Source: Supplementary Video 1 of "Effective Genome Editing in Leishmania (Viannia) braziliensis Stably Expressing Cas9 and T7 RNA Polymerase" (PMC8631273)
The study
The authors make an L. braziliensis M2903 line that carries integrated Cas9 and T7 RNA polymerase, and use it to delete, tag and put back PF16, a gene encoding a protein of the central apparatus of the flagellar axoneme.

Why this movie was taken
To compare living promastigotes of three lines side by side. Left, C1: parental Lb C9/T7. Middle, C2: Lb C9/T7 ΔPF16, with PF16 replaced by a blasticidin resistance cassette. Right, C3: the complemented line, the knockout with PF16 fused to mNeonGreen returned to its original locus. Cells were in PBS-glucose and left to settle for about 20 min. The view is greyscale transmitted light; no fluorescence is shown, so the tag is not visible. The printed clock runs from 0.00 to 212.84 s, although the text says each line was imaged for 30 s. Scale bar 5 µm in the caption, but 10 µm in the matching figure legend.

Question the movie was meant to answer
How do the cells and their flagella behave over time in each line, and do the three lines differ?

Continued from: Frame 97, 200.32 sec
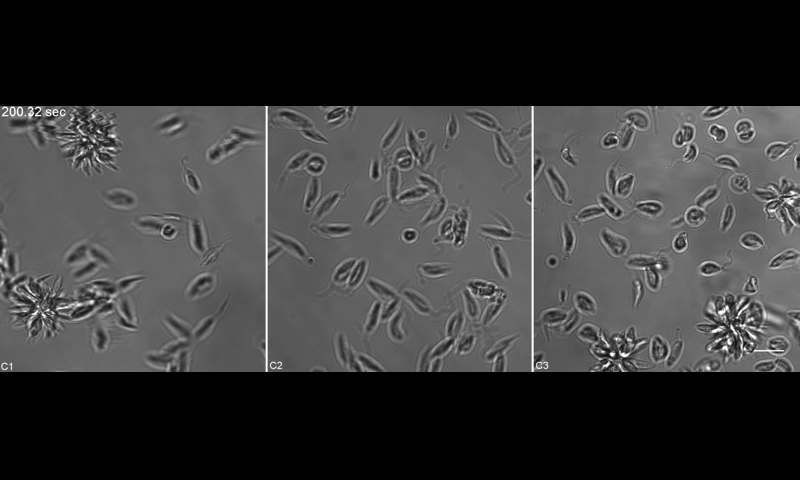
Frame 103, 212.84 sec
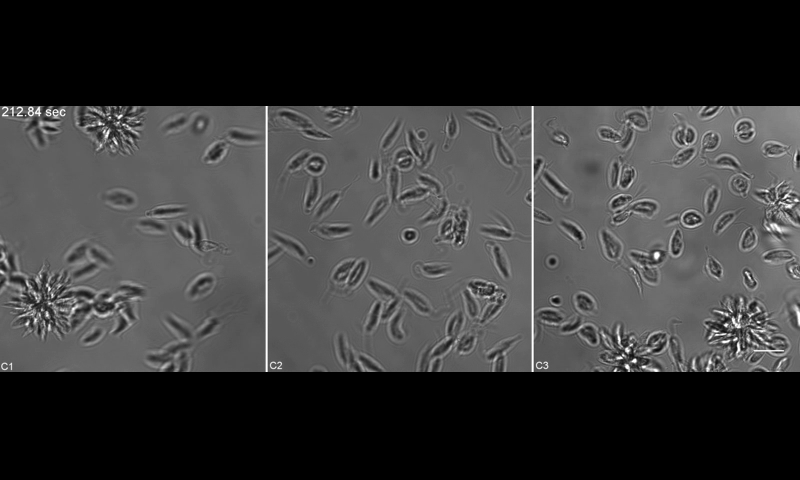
The complemented promastigotes are still beating and steering at the end of the movie. Above the scale-bar rosette, the cell with the hooked flagellum turns through roughly a right angle. Its flagellum looks kinked or doubled midway, then points away from its old side, as expected if beating pivots a nearly stationary body. A neighbour first swings its flagellum upward, then its body follows, so the flagellum probably leads the turn. A blurred shadow appears between them and is gone by the next new image, probably a cell passing above the focal plane. The small rosette stretches out an arm, then smears along one side.

In the parental line, the upper rosette moves well sideways while the lower one shifts only slightly, with jagged outlines midway, again favouring local pulling over flow.

Most PF16-null bodies end within a tenth of a body length of where they began, including the pair that opened and closed. The middle flagellum still changes, from a straight slant to an S. Within the limits of this sampling, tagged PF16 restores active motility, whereas deletion leaves flagella that are built and can bend but do not move the cell. The central-pair defect is inferred, and beat frequency and swimming speed remain unmeasured.

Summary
Promastigotes move when axonemal dyneins slide the outer doublets against each other; the central pair, which includes PF16, is thought to help organise that sliding into waves. At 0.00 sec all three lines have flagella, but large rosettes appear only in the parental and complemented fields. By 12.52 sec the rosettes shift and single cells turn, while most PF16-null bodies hold their places, as they do to the end. Complemented cells mostly pivot and make brief flagellar contacts (31–75 sec), and one of their rosettes creeps more than a cell length by 169 sec. Around 100 sec one flagellum smears into several strands, the most direct sign of beating. Rosette outlines turn jagged at times (from 100 sec on), probably from fast shaking. Parental cells travel flagellum-first past stationary neighbours near 144 and 200 sec. PF16-null flagella are not frozen: several swing, fold or hook between images, one pair of bodies opens by about 30 degrees and closes again, and one flagellum looks kinked between 131 and 188 sec. Without PF16, flagella are built and still bend, but do not move the cell.

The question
The movie answers clearly that the lines differ. Parental and complemented cells turn, relocate and change contacts; most PF16-null bodies stay within about a tenth of a body length of their starting places. Successive images correlate at 0.94 in the knockout field but only 0.29 in the parental and 0.22 in the complemented field. Recovery with tagged PF16 ties the defect to its loss, and matches the near paralysis reported for L. mexicana lacking PF16 (PMC6615630).

How the flagella behave is answered only partly. There are 35 different images, each about six clock seconds apart, whereas Leishmania beats at about 5 to 25 per second (PMC7595685), so beat frequency, wave direction and speed are unresolved. The paper's faster recording follows one cell per line at 20 frames per second: the knockout flagellum tip moves about a quarter to a fifth as far per frame as the other two, but it does move. One field per line cannot show whether rescue is complete, adhesion may help hold knockout bodies, and the central-pair defect is inferred.

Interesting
First, knockout flagella keep bending without moving their cells. Dyneins may still work but without coordination, or slack flagella may flex passively. I am confident of the shape changes; the kinked look, seen only in one flagellum while its neighbours stay smooth, makes residual dynein activity the likelier cause. High-speed imaging of knockout flagella with and without energy depletion would separate the two.

Second, large rosettes occur only in the two motile lines. Active flagella may be needed to gather or hold cells together; confidence is low to moderate, since culture stage or density could differ. Count rosettes in many density-matched cultures, and mix labelled knockout with parental cells to see whether immotile cells can join.

Third, complemented cells often pivot around the flagellar end and make contacts that break within a few images. The flagellar tip may be reversibly sticky, turning thrust into torque. I am confident of the pivoting, less so of adhesion. Some parental cells, such as a small group above the lower rosette, also hardly move, so adhesion or cell-cycle stage may matter there too. High-speed imaging, non-stick surfaces and gentle flow would test it.

